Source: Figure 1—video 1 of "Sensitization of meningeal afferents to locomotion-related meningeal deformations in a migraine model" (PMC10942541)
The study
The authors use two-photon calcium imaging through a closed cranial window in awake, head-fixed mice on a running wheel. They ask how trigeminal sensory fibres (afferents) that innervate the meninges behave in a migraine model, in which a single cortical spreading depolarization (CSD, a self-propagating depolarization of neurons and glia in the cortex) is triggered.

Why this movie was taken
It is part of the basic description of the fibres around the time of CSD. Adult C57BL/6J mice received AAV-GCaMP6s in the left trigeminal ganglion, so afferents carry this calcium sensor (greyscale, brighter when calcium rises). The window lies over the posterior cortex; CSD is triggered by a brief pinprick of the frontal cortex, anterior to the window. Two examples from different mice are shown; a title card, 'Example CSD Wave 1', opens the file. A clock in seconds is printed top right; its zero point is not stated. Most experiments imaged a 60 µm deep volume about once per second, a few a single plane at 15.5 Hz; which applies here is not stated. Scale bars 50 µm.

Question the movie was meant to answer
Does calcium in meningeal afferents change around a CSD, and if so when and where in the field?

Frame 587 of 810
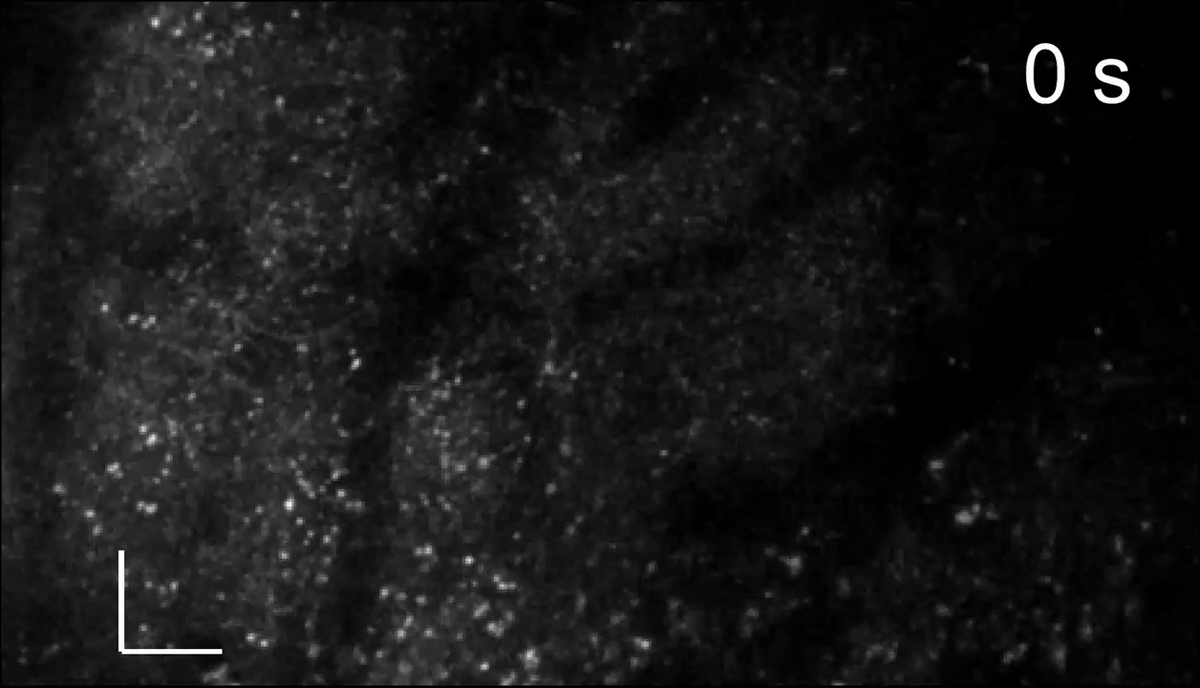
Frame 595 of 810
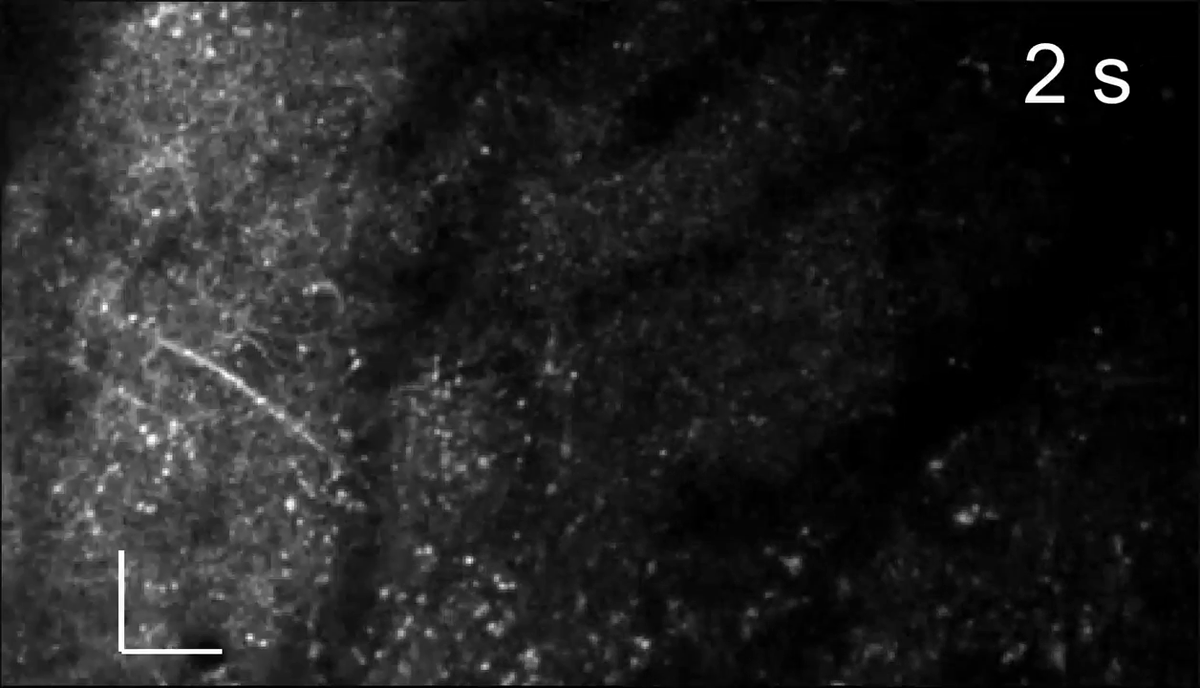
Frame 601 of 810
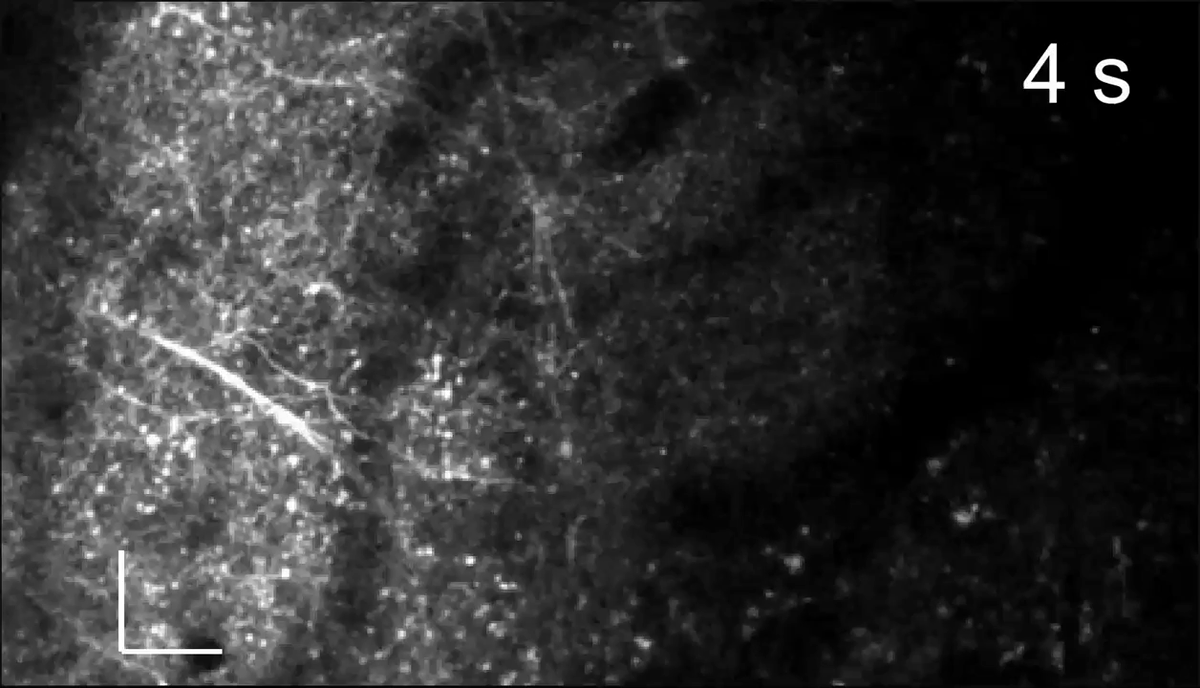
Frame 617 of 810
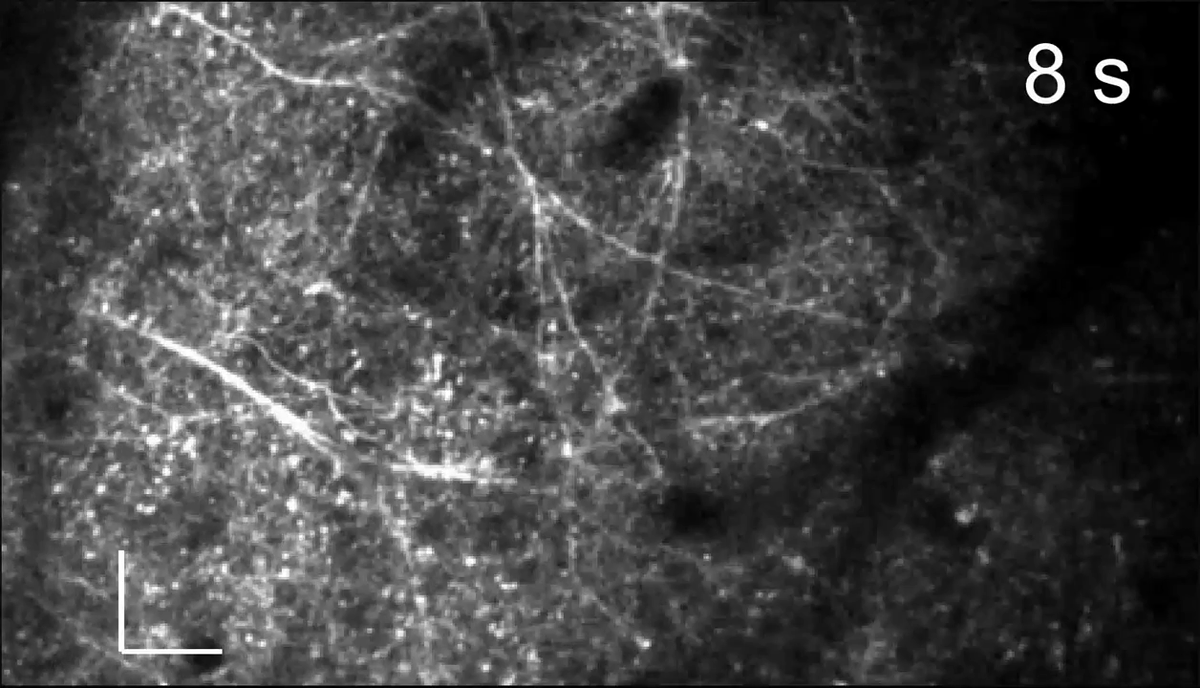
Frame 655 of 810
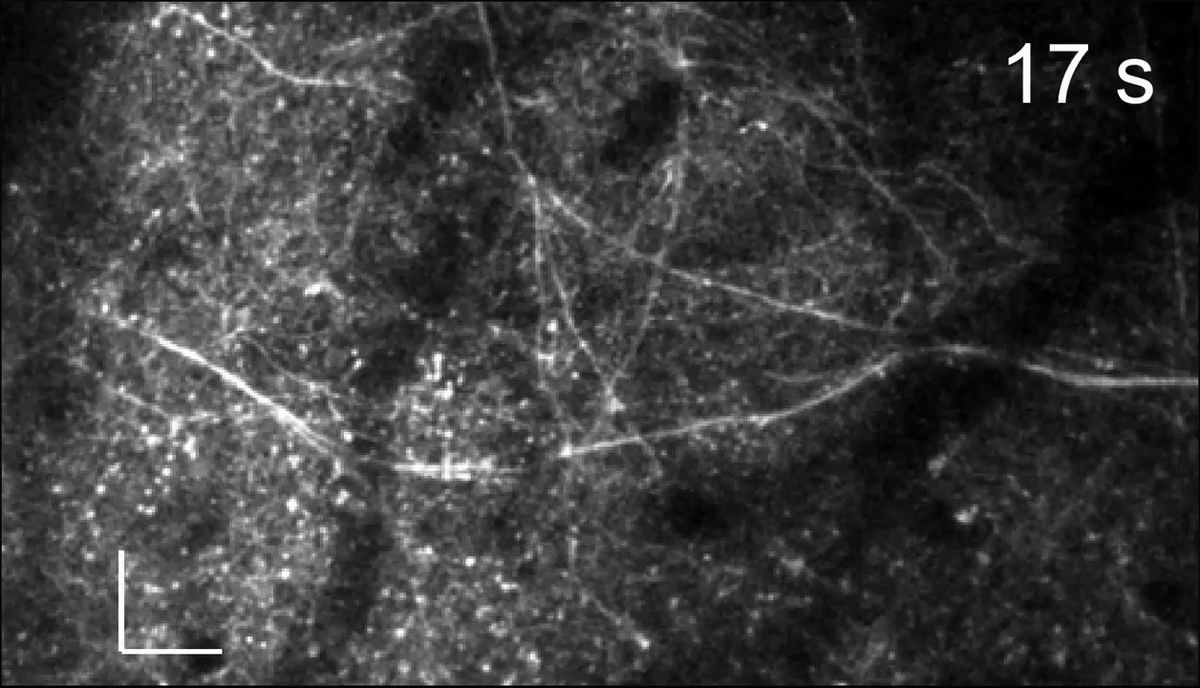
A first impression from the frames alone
Vessel-like bands shade the early-lit axon and the haze but not the late-lit axon, hinting at order of recruitment by depth. Seen: the fine haze and the first long axon are dimmed or interrupted at dark bands, and an aligned bright stretch reappears beyond the entry-side band. The curved axon crosses the oblique band without a break at 14-19 s. The first axon lights with the surrounding haze by 2 s; the curved axon lags its surrounding haze by 1-3 s (earlier notes). Established: large surface vessels absorb light and shadow structures beneath them. Inference: the first axon and haze may lie below the vessels, near the pia, and the curved axon above them, in dura. The trigger would then reach pial-level fibres first and dural fibres seconds later, as a mediator diffusing up from cortex would. The notes suggested depth as a guess; the shadowing is an independent clue to it.

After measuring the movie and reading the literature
Vessel shadows do not separate early from late axons
All three nerve fibres measured across dark vessel-like bands, two early and one late, fade there, and how much a fibre stands out does not clearly predict how late it lights, so this movie does not show deep fibres being reached before shallow ones.

The depth of these fibres cannot be tested in this flat movie; what can be tested is whether shading separates early from late fibres. It does not do so clearly.

In the second mouse a calcium wave enters from the left, lighting a haze of fine branches and then long axons. The first reader saw an early axon interrupted at a dark, vessel-like band and a later, curved axon apparently passing over another, and suggested deep fibres light before shallow ones.

The bands and the first axon's interruption are there. The contrast is not as described. Three measured fibres cross a marked band and 3 of 3 fade: the first axon keeps 0.24 of its signal above haze, an early upper fibre 0.39, the curved axon 0.30 and 0.31 at two dips. Fading is also common elsewhere: 9 of 16 dips away from those bands lose about half. In the reader's favour, the curved axon keeps more signal than the haze when averaged over the band, and its middle is bright over very dark haze.

The entry band almost disappears at 8-12 s and then returns, as expected from the pial constriction the paper shows. The upper fibre brightens and dims with it, as shadow predicts. The first axon's gap fills only modestly, so something else probably adds to it; leaving the imaged depth is an untested guess.

On timing, the shaded upper fibre lags its haze by 0.7-1.35 s around the band, and the stretch aligned with the first axon by 1.2 s; the curved axon lags by 1.5-1.7 s. Only the entry-side part of the first axon lacks a lag. Its core is clipped, though unclipped pixels still give it a smaller lag. Its difference from the curved axon, up to about 2.3 s, barely exceeds the 1.94 s between images. Across 40 segments of 6 fibres, lag correlates weakly with standing out from haze (0.25, p 0.12) and with position (0.28, p 0.08): leaning the reader's way, not significant, and not separable. In the other mouse 1 fibre unshaded over dim haze lags by at most 0.7 s.

One segment remains odd: the start of the curved axon lights 4.3 s behind its haze, after its own downstream part. Sideways motion does not explain it; a separate fibre might.

The paper reports the wave, haze and spread along fibres, favours diffusible mediators, and places most afferents in the superficial 20 um. None of its figures addresses depth order. Outward diffusion to leptomeningeal endings is published theory.

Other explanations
(a) Depth-ordered recruitment (about 8%). Tests needed: depth per fibre (cannot be run) and lag rising with depth (cannot be run); the shadow proxy was run and was not significant. For: A's near-zero lag, C's bright middle, the authors' preference for diffusible mediators. Against: C's two dips match A's; the shaded upper fibre lags; the paper says most afferents lie in the superficial 20 um.
(b) A, the aligned stretch and C are one fibre or bundle passing in and out of the imaged volume (about 25%, compatible with the best explanation). For: end-to-end course, blunt ends near x390, 520, 565. Against: gaps untraced; the start of C lights at 8.9 s, after its downstream part at 6.7 s.
(c) Clipping and sparse sampling shape the lag contrast (contributing, about 50%). For: A clipped, C not; 1.94 s images. Against: unclipped pixels still give A a smaller lag.
(d) Focus shift delays the start of C (about 15%). For: inconsistent z-shifts at wave time in the paper. Against: sideways shift around it is 0.3 px or less from 5.8 s and sharpness does not jump when it appears; z-motion itself is untested.
(e) The start of C is a separate fibre (about 40%). For: abrupt start, later onset. Against: smooth alignment with C.

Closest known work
Nearest: PMC10942541 (source, opened): same wave, along-fibre spread, background wave, constriction, diffusible-mediator idea; no depth order. PMC9065921 (review, opened by passage): theory that cortical mediators diffuse outward to leptomeningeal endings, with an arachnoid barrier before dura; no per-fibre delays. PMC13171100 (opened by passage): macrophage calcium after pinprick CSD, not nerve fibres. PMC5242377 (title and abstract opening only): later sensitisation of rat dural afferents. What is left as new after these: nothing established; only the untested idea of depth order and the single late segment at the start of C.

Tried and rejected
Half-rise onset of clipped ridges gave A an apparent lead; with unclipped pixels it shrank but did not wholly vanish. Correlation of excess with haze along each fibre: A 0.59, C 0.69, others -0.15 to 0.31; C follows haze at least as closely as A, but dimming toward the field edge confounds this. Automatic ridge lag map: medians 1.24 s and 0.53 s in examples 2 and 1, both about 0.6 of an image interval, so absolute lags are not trusted; in example 2 lag is somewhat larger on the far side (1.5-2.0 s beyond x600 against 0.8-1.2 s before), which favours the reader or a position effect. Using persistence of A's gap as proof against shadow was softened: its excess does rise somewhat, and the upper fibre behaves as shadow predicts. Reading C's dips as full breaks was rejected: the fibre stays faintly visible.

